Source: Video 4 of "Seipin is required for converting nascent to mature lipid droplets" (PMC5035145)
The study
Seipin is an endoplasmic reticulum (ER) membrane protein implicated in lipid droplet biology. The authors deplete it from Drosophila and human cells, feed the cells oleic acid to induce lipid droplets, and film them live to ask what seipin does in droplet formation.

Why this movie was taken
It compares Drosophila S2 cells, control (left) and seipin knockdown by RNAi (right, "Seipin KD"). The cells express GFP-LiveDrop, a membrane hairpin piece of the enzyme GPAT4 fused to GFP, used to mark forming lipid droplets, and BFP-KDEL, an ER marker. The colours are not stated for this movie; from the markers, green should be LiveDrop and magenta the ER. Cells had oleic acid for 30 min before filming. Spinning disk confocal, deconvolved. Originally acquired at about 0.38 s per frame for 1 min; this file has 40 frames, so about 1.5 s apart. The clock reads seconds:milliseconds, 00:00 to 58:30. No scale bar is visible.

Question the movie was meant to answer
How do LiveDrop-marked structures look and behave over about a minute in cells with and without seipin depletion?

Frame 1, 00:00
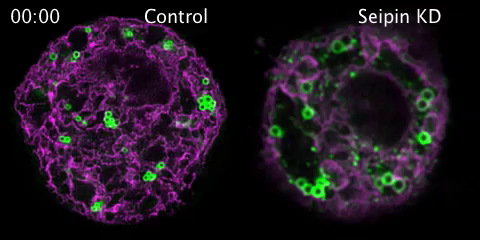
These Drosophila S2 cells are turning a fatty acid load into stored fat. Oleic acid is activated and esterified to triglyceride by ER enzymes; from other work, the oil collects between the ER membrane leaflets, forms a lens and buds toward the cytosol under a phospholipid monolayer. LiveDrop's hairpin, lacking a lumenal domain, can sit in either membrane and moves from the ER onto this monolayer, so it marks droplets early. Seipin forms ring-shaped oligomers in the ER at droplet contact sites, and the experiment asks what fails without it.

Thirty minutes into feeding, the control cell already has established droplets: LiveDrop forms rings around unlabelled oil cores, singly or in tight clusters, closely apposed to a fine KDEL-marked ER network. Little LiveDrop remains visible elsewhere in the ER, suggesting it has largely concentrated on droplets.

The seipin-depleted cell also makes droplets, so oil storage is not abolished. Its rings are about twice the diameter of the control's; in other work, droplets made without seipin lack surfactant phospholipid and often coalesce into supersized ones (PMC10853036). It also holds many small LiveDrop puncta with no resolvable core, scattered between the rings. These are probably nascent droplets that have not grown, though one frame cannot exclude LiveDrop aggregates or vesicles. Its ER looks hazier and less finely reticulate, which may partly reflect focus or cell-to-cell variation.

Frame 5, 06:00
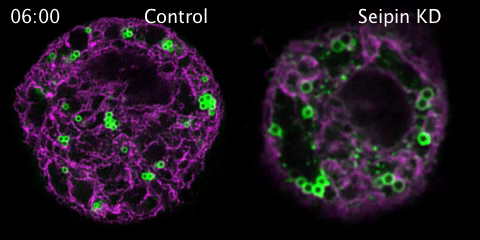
The seipin-depleted cell's small LiveDrop bodies are mobile, while its large droplets stay almost fixed. Over six seconds the puncta beside the nucleus and among the rings change position from frame to frame, and the group near the upper side of the nucleus is rearranged, although a few others barely move. This argues against all of them being static aggregates and fits tiny droplets that are weakly anchored to the ER, or not anchored at all. In other work, seipin stabilizes ER-droplet contacts, so its loss could leave small droplets free to wander. Motile vesicles remain possible, and sampling every 1.5 s makes individual puncta hard to follow.

The control cell's droplets hold their places and their clusters, even as the ER tubules around them reshape, so they are probably tethered to the network. A ring sharpening low in this cell and a third joining a pair most likely drifted into the optical section, since droplets should not grow this quickly.

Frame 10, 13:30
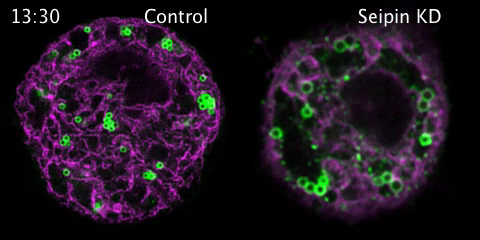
The control cell's droplets stay attached to their neighbourhood but are not rigidly held. Left of the central cluster, the pair with its dimmer third member turns over several seconds, from side by side to nearly stacked, without dispersing. The third droplet brightens and dims as the group turns, supporting the earlier reading that it moved through focus rather than formed. Such pivoting fits droplets held by flexible ER tubules that reshape around them, although contact between droplets could also keep the group together. A faint LiveDrop spot near the nucleus probably also came into focus.

In the seipin-depleted cell, small LiveDrop bodies keep shifting among mostly stationary large rings. One near the upper periphery is smeared at 10:30 and sharp at 12:00; by 13:30 only a dimmer body lies slightly deeper in the cell, so it has probably moved or left focus. A bright one beside the nucleus stays put. The seipin-depleted cell therefore holds a mixed population, probably some tethered or confined and some free. No punctum visibly swells into a ring, as expected over 7.5 seconds, so their failure to grow remains untested here.

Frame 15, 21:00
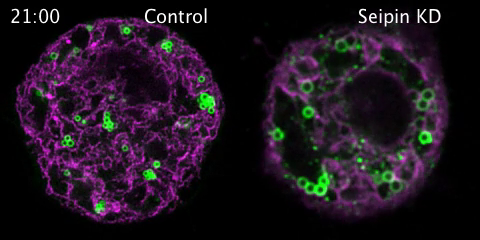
The control cell still keeps its droplets in local groups, with each group free to turn. The trio left of the central cluster settles into three distinct LiveDrop rings by 18:00 and keeps that triangle, so its dim third member was an existing droplet. A lone ring nearby fades by 19:30, while a compact spot beside another ring brightens and stays there. KDEL-marked ER also fills in along the nuclear edge, so the optical section has probably shifted slightly or the nucleus has moved. That makes movement through focus more likely than droplet loss or birth, although the spot could be a very small droplet.

In the seipin-depleted cell, small bodies rearrange below the nucleus and around the upper rings, and a bright one becomes evident beyond the nucleus's lower right at 21:00, while most large rings hold position. The bright punctum beside the nucleus dims to about half by 21:00 and shifts slightly along the nuclear rim, but it is still there, so it looks confined to that rim, perhaps by an ER or nuclear-envelope contact. Depletion thus leaves most small bodies mobile and a few held, with no visible growth or fusion.

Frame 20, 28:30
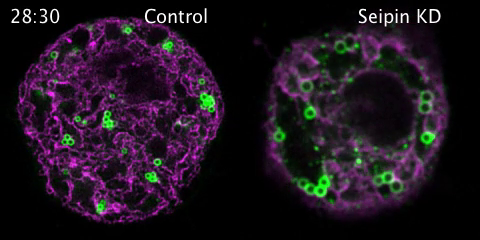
Both cells keep their larger droplets as discrete, unfused bodies, and the clearest difference is still the restless small LiveDrop bodies in the seipin-depleted cell. Those below its nucleus rearrange without clearly becoming fewer. The bright body beyond the nucleus's lower right lies about one large-droplet width nearer the nucleus by 28:30, assuming it is the same one, whereas a bright punctum directly below the nucleus stays near its place. Another appears near the cell edge at 24:00 and is gone at 25:30. Such behaviour fits weak or absent tethering to the ER for some bodies, but movement through focus or vesicle traffic could also produce it.

Its large droplets are not rigidly fixed either: the pair beside the nucleus turns from oblique to nearly stacked, and a third ring becomes distinct in the lower group, probably by entering focus. The earlier contrast therefore applies mainly to small bodies, since large droplets pivot locally in both cells.

The control trio keeps its triangle while nearby KDEL-marked tubules reshape. Its spot near the nucleus sharpens as a low ring fades, more consistent with focal movement than with droplet birth and loss.

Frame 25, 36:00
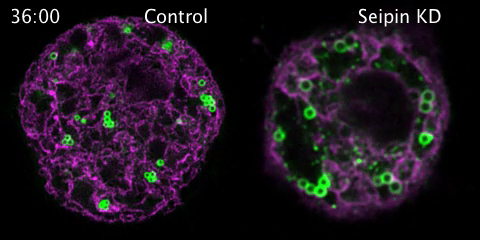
The control cell keeps its droplets in local groups that turn and loosen without dispersing or fusing. The trio left of the central cluster holds its triangle until 31:30, then tilts over the next few seconds, while the crowded cluster at the cell's edge opens into more clearly separate LiveDrop rings. Flexible attachment to the shifting ER would allow this, though droplet-droplet contact could contribute. KDEL-marked ER meanwhile spreads over the nuclear region until its clear profile is roughly half what it was at 27:00, so the optical section has moved toward the nucleus's edge or the nucleus has moved. A small lone ring below the centre that is present at 31:30, only a smear at 33:00 and then gone therefore most likely left the section; lipolysis should not erase a droplet this fast. The compact spot beside its neighbouring ring persists without growing.

In the seipin-depleted cell, small LiveDrop bodies still rearrange below the nucleus and become more evident toward its lower right by 36:00. One at the lower cell edge, beneath the chain of large droplets and in view since 07:30, creeps along the periphery without being lost, so slow, confined movement occurs as well as rapid shifting. Large rings mostly hold position, and none visibly grows.

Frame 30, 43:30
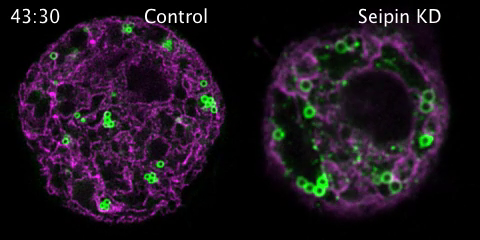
The control cell's droplet groups keep rolling as units, and this changes which members lie in the optical section. The trio left of the central cluster shows three LiveDrop rings until 37:30; its right-hand member then blurs, the upper one dims, and by 43:30 only one crisp ring remains. This stepwise loss fits a tilting, ER-held group better than fusion, since the remaining ring does not enlarge, or lipolysis. Meanwhile the compact bottom cluster still resolves into separate rings, so its droplets had not merged.

In the seipin-depleted cell, small LiveDrop bodies keep rearranging below the nucleus and above it, while large rings barely move. The punctum at the lower edge shifts along the periphery and dims after 40:30 but is still visible at 43:30, and one at the nucleus's upper left persists. A few upper bodies occupy areas with little KDEL signal, consistent with weak ER attachment, although most small bodies lie amid KDEL-marked ER and thin tubules could be unresolved around the others. None visibly grows into a ring.

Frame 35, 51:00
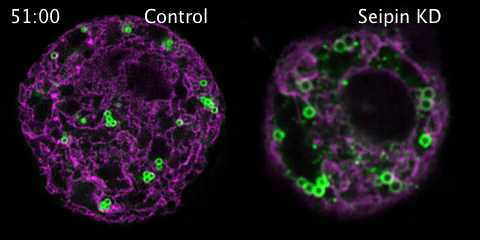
The control cell's droplet groups keep turning within their neighbourhoods, and this again mimics birth and loss. The one crisp LiveDrop ring left of the trio stays in view, with only haze where its partners were. It is the ring paired with the compact spot that blurs by 46:30 and is nearly gone by 49:30, while the spot persists. Near the right-hand cluster, a blurred spot sharpens into a small ring by 49:30. Filling with oil within a few seconds is unlikely, so this is probably an existing droplet entering focus. A partner likewise emerges beneath the lone lower ring, first as a smear at 46:30-48:00 and then as a dim ring by 51:00. The central cluster swings into a slanted chain and the lower one reshuffles, without fusing or scattering, as expected if flexible ER links or mutual contacts hold them.

In the seipin-depleted cell, small bodies still rearrange above and below the nucleus, and one shifts near the lower droplet cluster. The punctum at the nucleus's upper left stays put and the one at the lower cell edge is bright again, so mobility remains mixed. Large rings barely move; one by the right edge loses an adjoining LiveDrop patch without enlarging, giving no sign of fusion.

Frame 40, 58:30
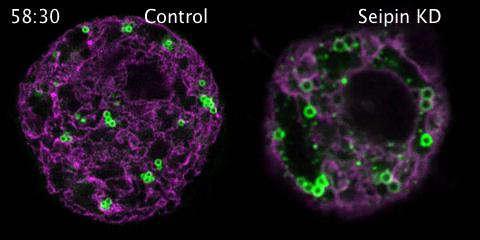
The control cell's droplets again turn into and out of the optical section as local groups. Where the trio had been reduced to one LiveDrop ring, a smear grows beside it by 55:30 and becomes a distinct second ring by 57:00. This is probably a former member rolling back into focus, since oil filling should be slower. The lower ring's dim partner recedes after 54:00, and a ring near the upper left edge weakens from 54:00 to a smear by 57:00. The central chain of three stays together without fusing.

In the seipin-depleted cell, small bodies still rearrange below the nucleus and in the KDEL-poor region above it, while large rings hold position. A bright punctum below the nucleus is strong again from 54:00 at a place it has occupied for most of the movie, and the one at the nucleus's upper left persists, so some are confined. The long-lived one at the lower cell edge is lost after 52:30, probably out of focus.

Over the minute, small bodies never visibly grew into rings, but that is too short to show failed growth. Their abundance and mobility fit weakened ER attachment without seipin, though one cell per condition cannot establish it.

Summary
S2 cells fed oleic acid esterify it to triglyceride in the ER. From other work, the oil buds into droplets under a phospholipid monolayer, and seipin probably stabilizes the ER-droplet junction (PMC9935593). By 00:00 both cells already hold LiveDrop rings around unlabelled oil cores, so storage proceeds despite seipin depletion.

The control droplets sit singly or in groups within a fine KDEL-marked ER network. They pivot locally without dispersing or visibly fusing. The trio left of the central cluster turns by 13:30, shows three rings from 18:00 to 37:30, and is down to one crisp ring by 43:30. That ring stays, and a second returns beside it by 57:00, so its partners had probably left focus rather than been consumed. The control's nuclear profile roughly halves between 27:00 and 36:00, which also points to a shifting optical section.

The seipin-depleted cell has rings about twice the control's diameter, mostly stationary, plus many small LiveDrop bodies. These rearrange throughout, although a few stay near their places for much of the movie. Over the minute, none visibly grew into a ring. Weak ER tethering is a plausible cause, but the movie does not measure attachment directly.

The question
The movie answers partly. In the control, LiveDrop marks mainly discrete rings that remain in local groups near the ER. In the seipin-depleted cell, it marks larger rings together with many small bodies: on average about 15 clear, isolated puncta per frame against about 6 in the control. The difference in appearance is clear from 00:00 and persists at 28:30 and 58:30. Behaviour differs too: from one frame to the next, LiveDrop is found again in nearly the same place for about 40% of the depleted cell's small bodies, but for about two thirds of its large droplets and at least as many of the control's few small spots.

Mobility is mixed, and focal drift complicates appearances and losses. One cell per condition, without full tracking, cannot establish a general effect. Growth takes longer than a minute, and LiveDrop alone cannot show whether the small bodies contain oil. In the study's Video 1, large LiveDrop bodies are present in a depleted cell as filming starts, so the large rings here may also predate much of the feeding.

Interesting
1. A minority of small LiveDrop bodies in the seipin-depleted cell, mostly near its upper side, lie in persistently KDEL-poor areas; most lie amid KDEL-marked ER. The few may be detached droplets or vesicles, or may sit on unresolved ER tubules. The position is clear, detachment uncertain. Correlative electron tomography and a neutral-lipid dye would distinguish these, and tracking with and without microtubule depolymerization would test for motor transport.

2. Control droplets pivot as groups, as the trio does between 00:00 and 43:30. Flexible ER links or droplet-droplet adhesion could hold them. I am fairly confident of the group motion, but not of its cause. Fast volumetric imaging, followed by perturbing ER shape or candidate tethers, would test it.

3. KDEL forms rounded outlines at the upper left of the seipin-depleted cell and near its lower droplets, lasting from 00:00 to 58:30. ER may wrap other organelles there, or its sheets may be altered. Persistence is clear, but a link to seipin is speculative. Organelle markers, many matched cells and seipin re-expression would test it.

